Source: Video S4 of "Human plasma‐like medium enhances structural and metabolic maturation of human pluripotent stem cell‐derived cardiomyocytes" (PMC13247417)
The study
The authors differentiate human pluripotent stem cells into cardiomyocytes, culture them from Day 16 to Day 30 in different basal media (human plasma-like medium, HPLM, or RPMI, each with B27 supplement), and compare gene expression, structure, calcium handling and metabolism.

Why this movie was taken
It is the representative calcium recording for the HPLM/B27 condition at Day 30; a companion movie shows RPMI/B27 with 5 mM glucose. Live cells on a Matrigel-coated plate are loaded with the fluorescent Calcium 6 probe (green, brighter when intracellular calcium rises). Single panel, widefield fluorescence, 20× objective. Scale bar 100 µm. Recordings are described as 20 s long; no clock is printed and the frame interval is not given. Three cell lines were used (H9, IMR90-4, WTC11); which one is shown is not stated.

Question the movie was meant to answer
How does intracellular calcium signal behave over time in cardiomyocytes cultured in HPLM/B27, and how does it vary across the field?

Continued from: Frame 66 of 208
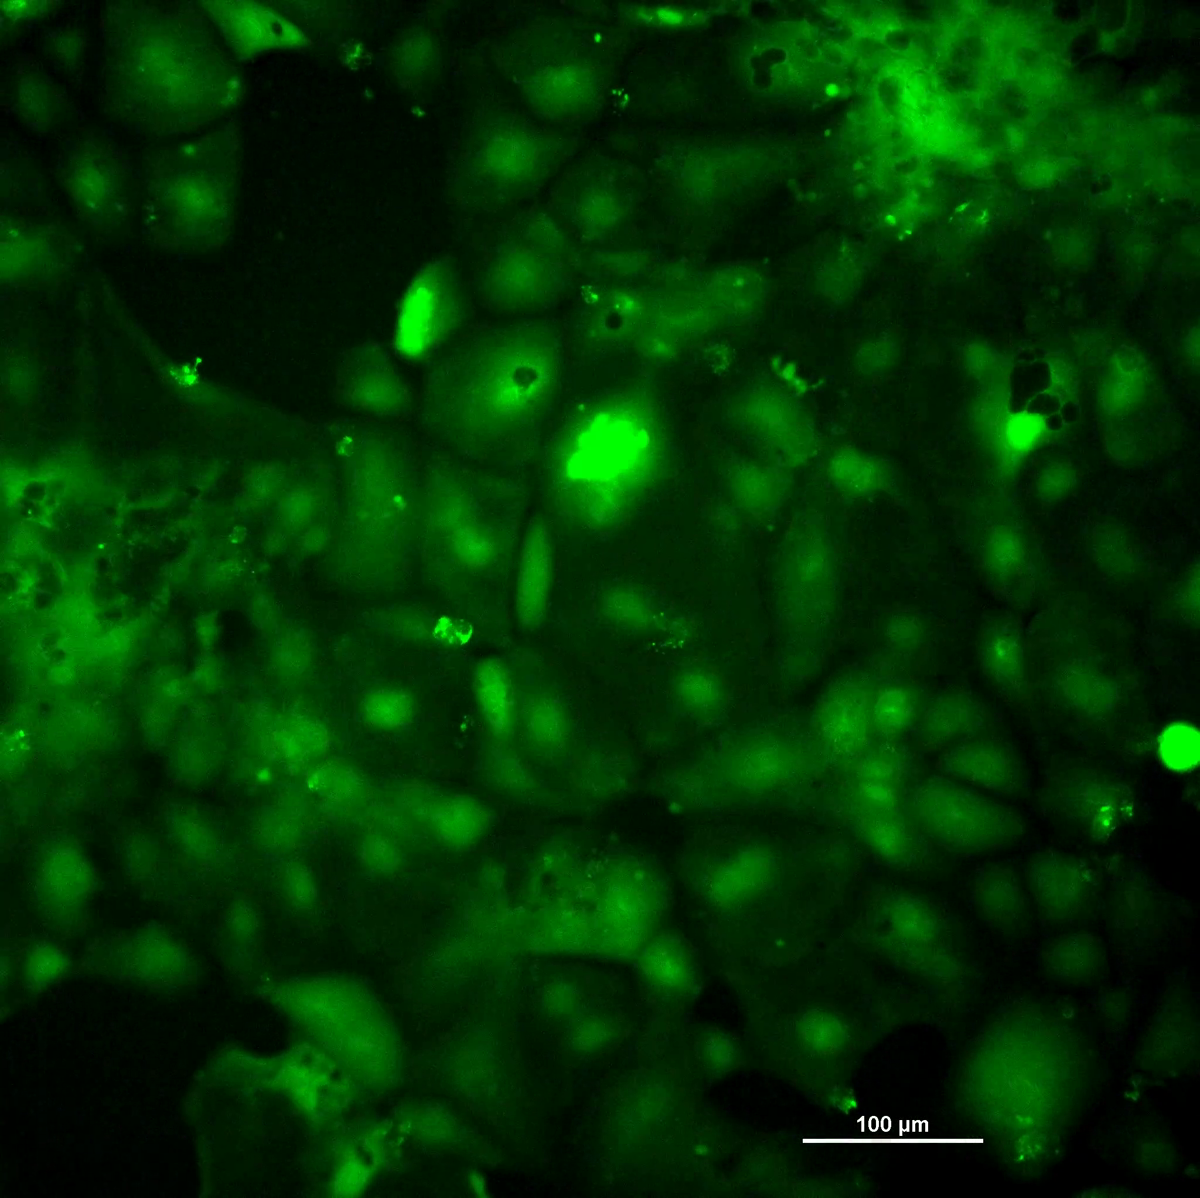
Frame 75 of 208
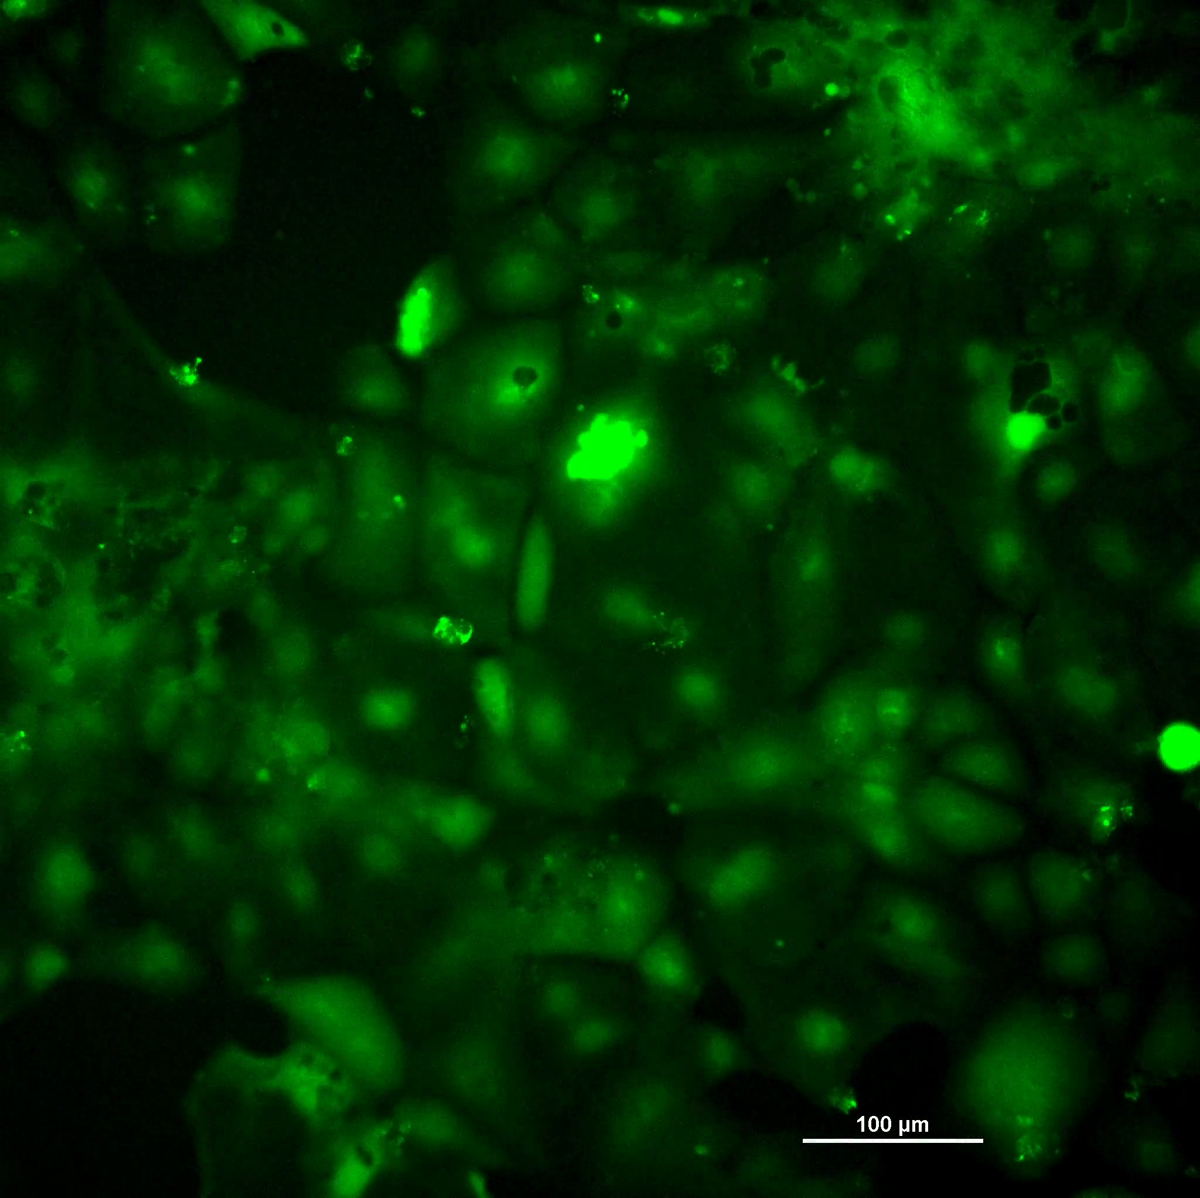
The coupled cardiomyocytes finish clearing the third beat's calcium and settle back into diastole. Signal in both clumps falls most by about frame 71, then hardly changes to 75, with no second rise. This third fast-then-slow recovery ends a little below the earlier resting level. The cell-free gap has dimmed as well, so dye bleaching probably contributes; within that limit, removal appears to keep pace with release and there is no sign of diastolic build-up.

The long flat cell beside the central mass shows the clearance well: its cytoplasm darkens along its length until mainly its centre stands out. The slender cell stays steady, as do, nearly, the broad bright cells bordering the lower gaps. Those cells may be non-muscle or poorly coupled, although a small transient could be hidden by their high resting signal.

As the left-hand clump's haze fades, its cavities regain most of their resting position, consistent with the muscle relaxing as calcium leaves troponin.

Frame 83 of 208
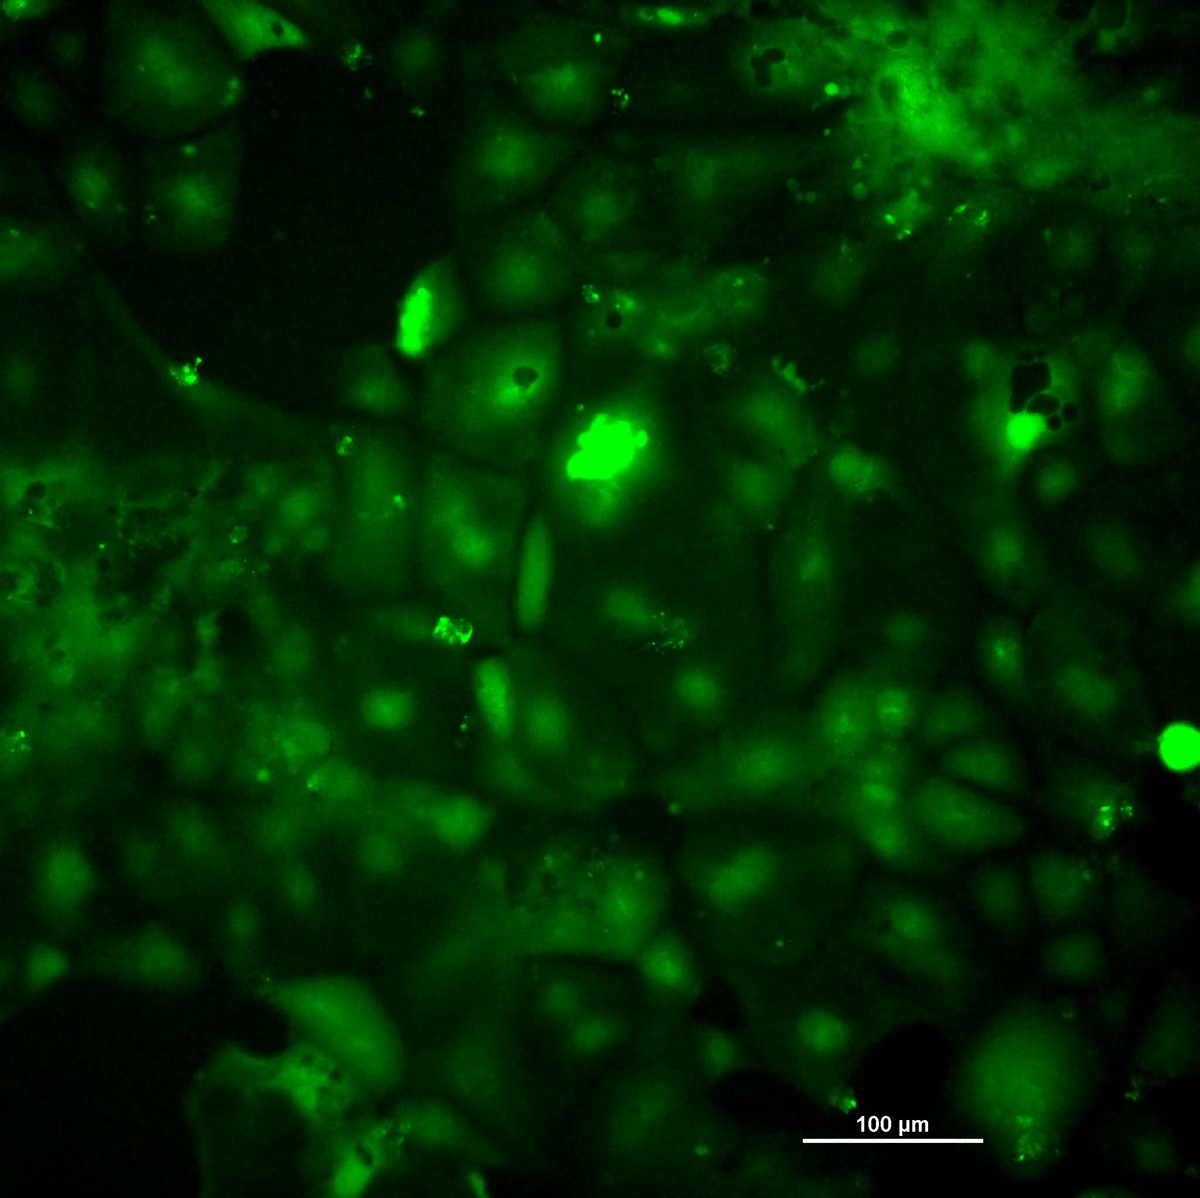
The cardiomyocytes hold diastolic calcium through frame 82, and by 83 the fourth beat is just beginning. The upper-right clump and the tissue along its border have made about a tenth of their full rise, while the left-hand clump and the long flat cell are still at rest. This comes 25 frames after the third upstroke began, when the next beat is due, so it more likely marks the first L-type entry and sarcoplasmic reticulum release than a stray local event, though one faint frame cannot prove it.

The upper-right clump was also ahead at the start of the third beat. A repeat of that order makes early activation there more plausible, perhaps with the pacemaking cells in or beyond it, although its thickness would also make a small rise easier to detect. The pause before it shows no extra release. The resting signal only sinks slowly, as bleaching would make it do, so a small rise in resting calcium could be hidden.

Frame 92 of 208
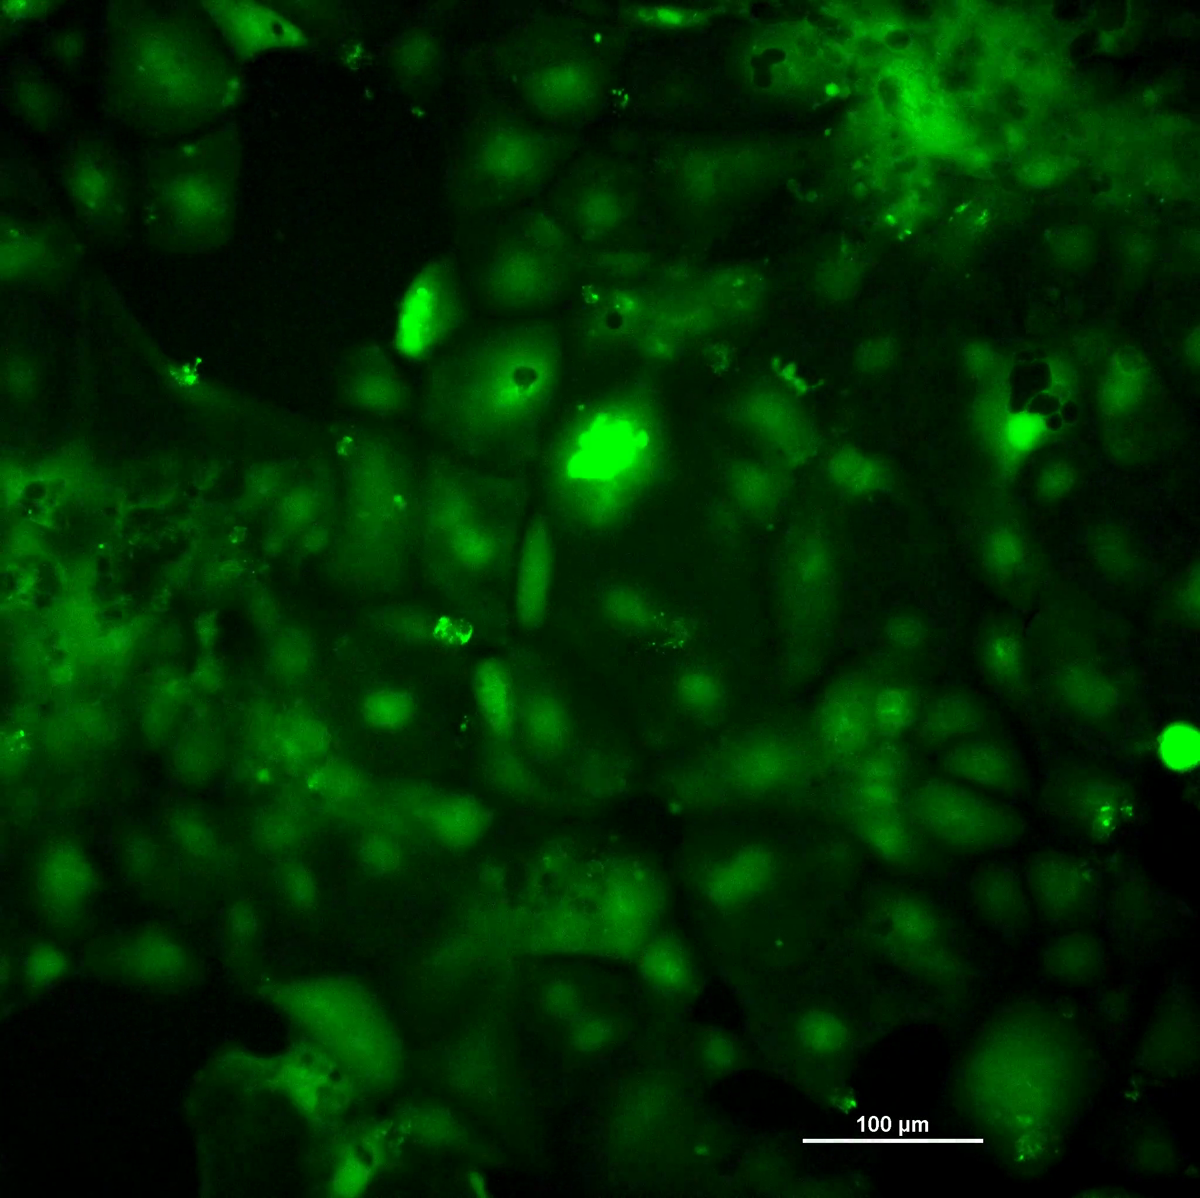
The cardiomyocytes complete the upstroke of the fourth shared beat and are well into clearing its calcium, confirming that the faint rise at frame 83 was its onset. At 84 both clumps and the flat cells between them are bright. Calcium is highest at about 86, falls from 87 and approaches rest by 92.

The upper-right clump led by less than two frames: the left-hand clump, over 500 µm away, silent at 83, has made most of its rise by 84. If 208 frames span 20 s, a lag of about 0.1 s would mean roughly 5 mm/s or faster. Calcium waves passing through single heart cells by release and diffusion travel at about 0.05–0.1 mm/s (PMC13754233), so gap-junction conduction of action potentials explains the spread far better. The exact speed remains unresolved.

The 25-frame interval repeats, supporting a regular rhythm. The vacuoles narrow at 84 and largely recover by about 88–90. The left-hand clump's cavities are displaced furthest about two frames after that clump's calcium peak and are mostly back by 92, so contraction trails calcium. The slender cell still barely changes.

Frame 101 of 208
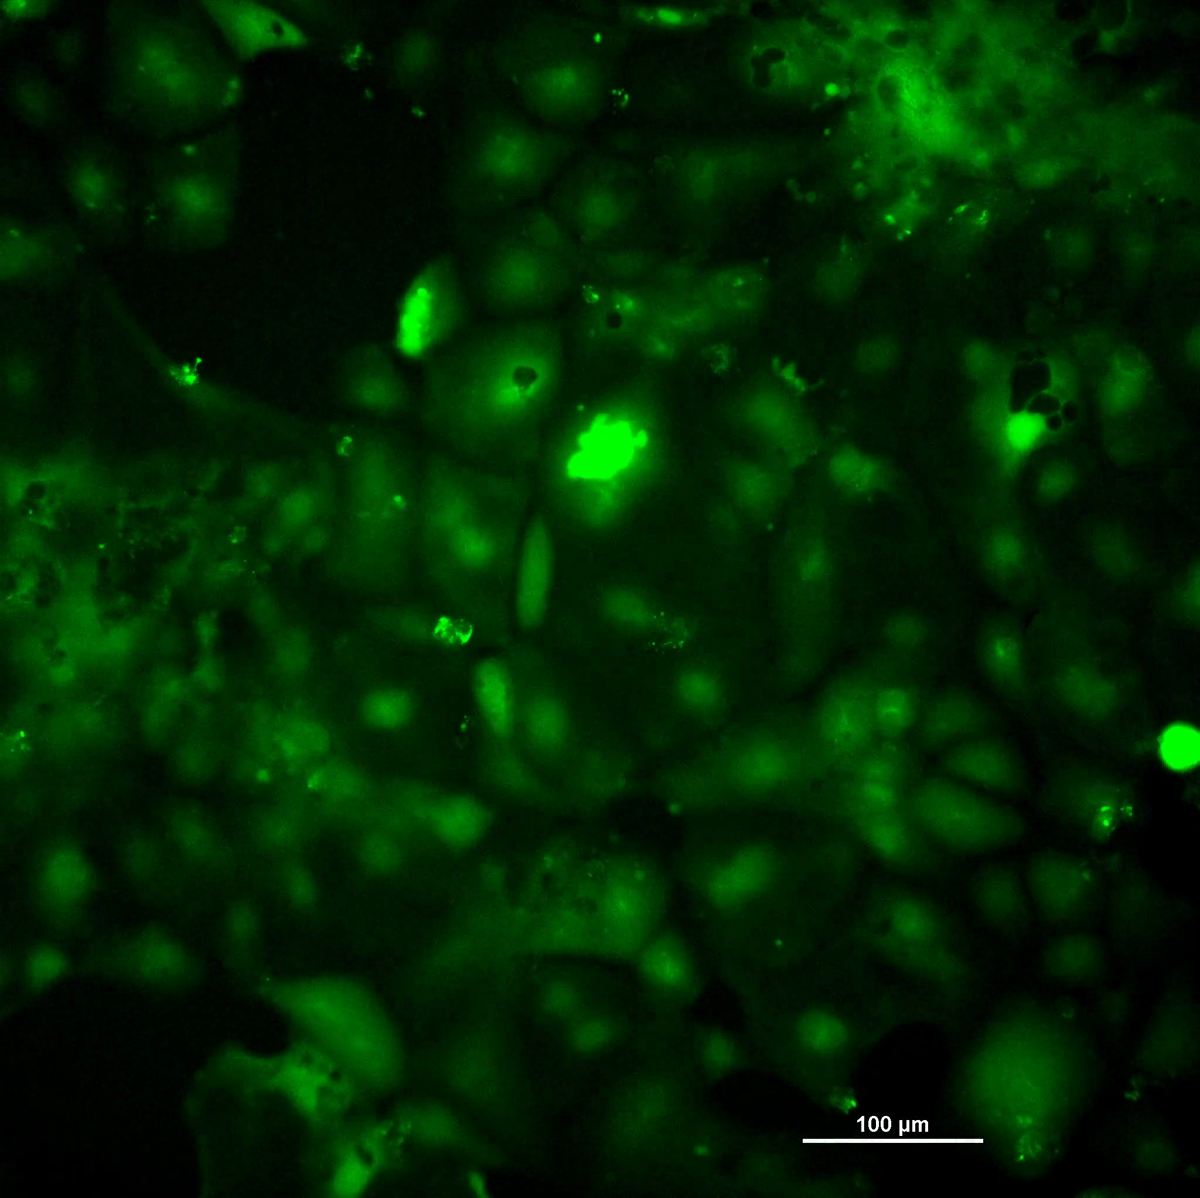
The cardiomyocytes clear the last of the fourth beat's calcium and enter diastole. Both clumps and the long flat cell beside the central mass lose a little more signal from frame 92 to about 97, then change hardly at all to 101. This is the slow tail expected as SERCA and the exchanger work on low remaining calcium. Rise and recovery together took about 12–14 frames, so roughly half of each 25-frame cycle is spent near rest.

No cell group fires early, so there is still no visible sign of calcium leaking from refilled stores to trigger extra beats, though small sparks would be missed here. Quiet calcium need not mean quiet membranes: if the sheet is unpaced, pacemaking cells are probably depolarizing slowly towards threshold, as known in other stem-cell-derived cardiomyocytes. At this rhythm the fifth upstroke is due near frame 108. The slender cell and edge sphere remain steady.

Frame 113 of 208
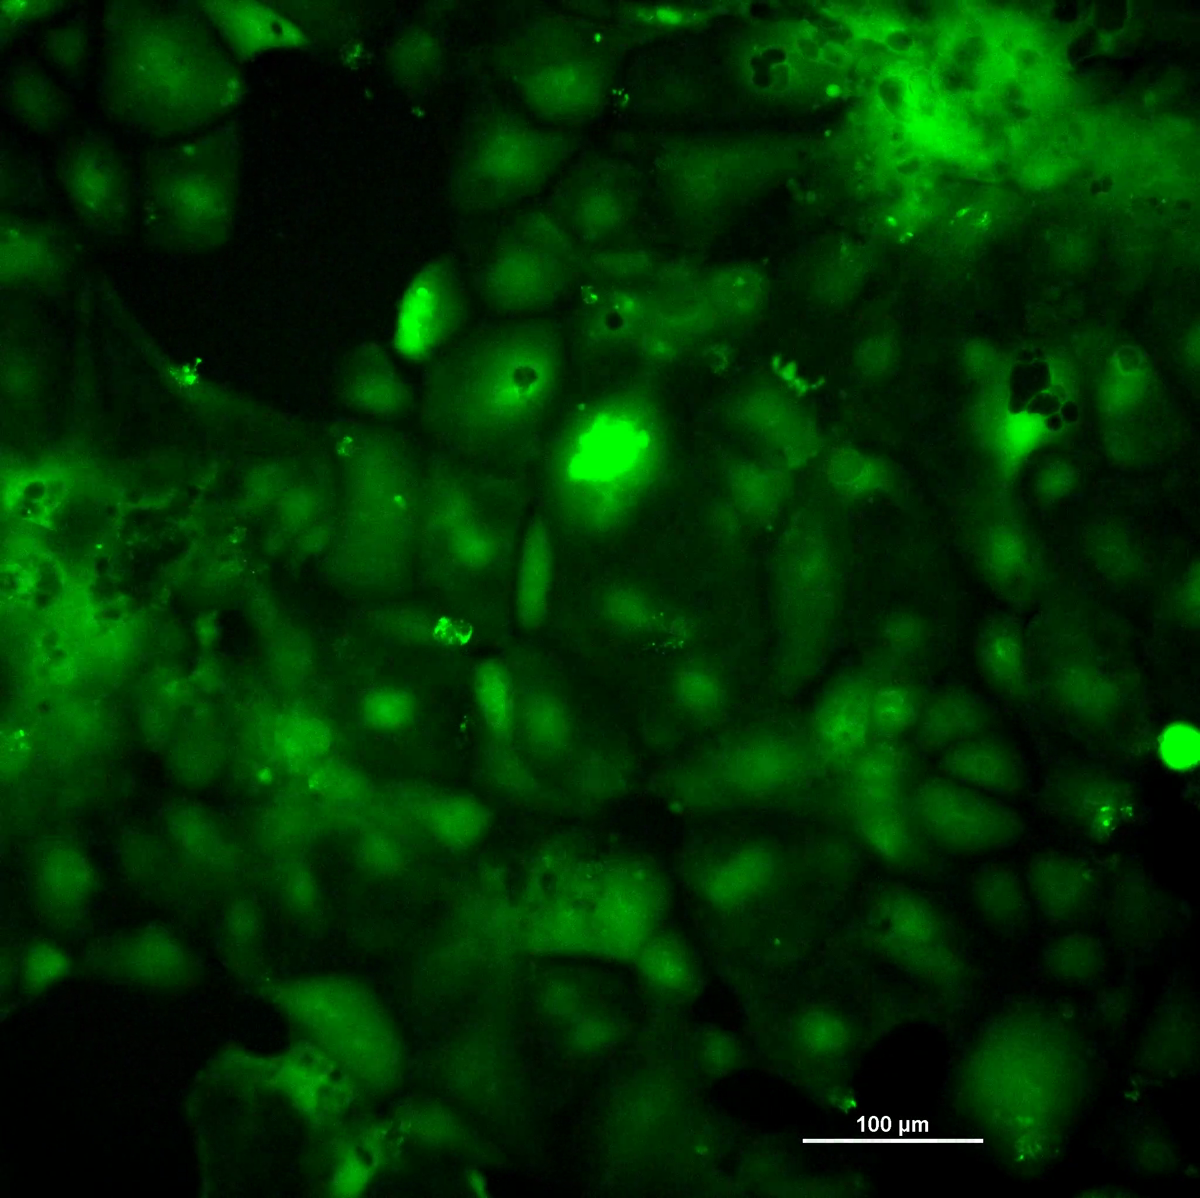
The cardiomyocytes fire a fifth shared transient on schedule. Calcium stays diastolic through frame 108, rises across both clumps and many flat cells at 109, peaks at about 111 and has only begun to fall at 113. The predicted upstroke is met within a frame, so four successive intervals of about 25 frames now support a stable pacemaker source, or pacing if used. Both clumps are already most of the way up at 109, so this beat cannot test whether the upper-right one leads.

The long flat cell again brightens along its length. In the small cell just above it, bright cytoplasm surrounds a darker rounded interior, leaving a rim from 109 to 113. The interior rises less, but in the same frame, and is already falling by 113. If it is the nucleus, it shows no late filling; in other stem-cell-derived cardiomyocytes nuclear and cytosolic calcium start to rise together but the nuclear rise and decay are slower (PMC6466844). A body with little calcium-sensitive dye, or a vacuole under blurred cytoplasmic light, could look the same.

Beside the vacuoles, the bright body spreads into a wedge, consistent with renewed contraction plus added calcium light. The slender cell remains nearly steady.

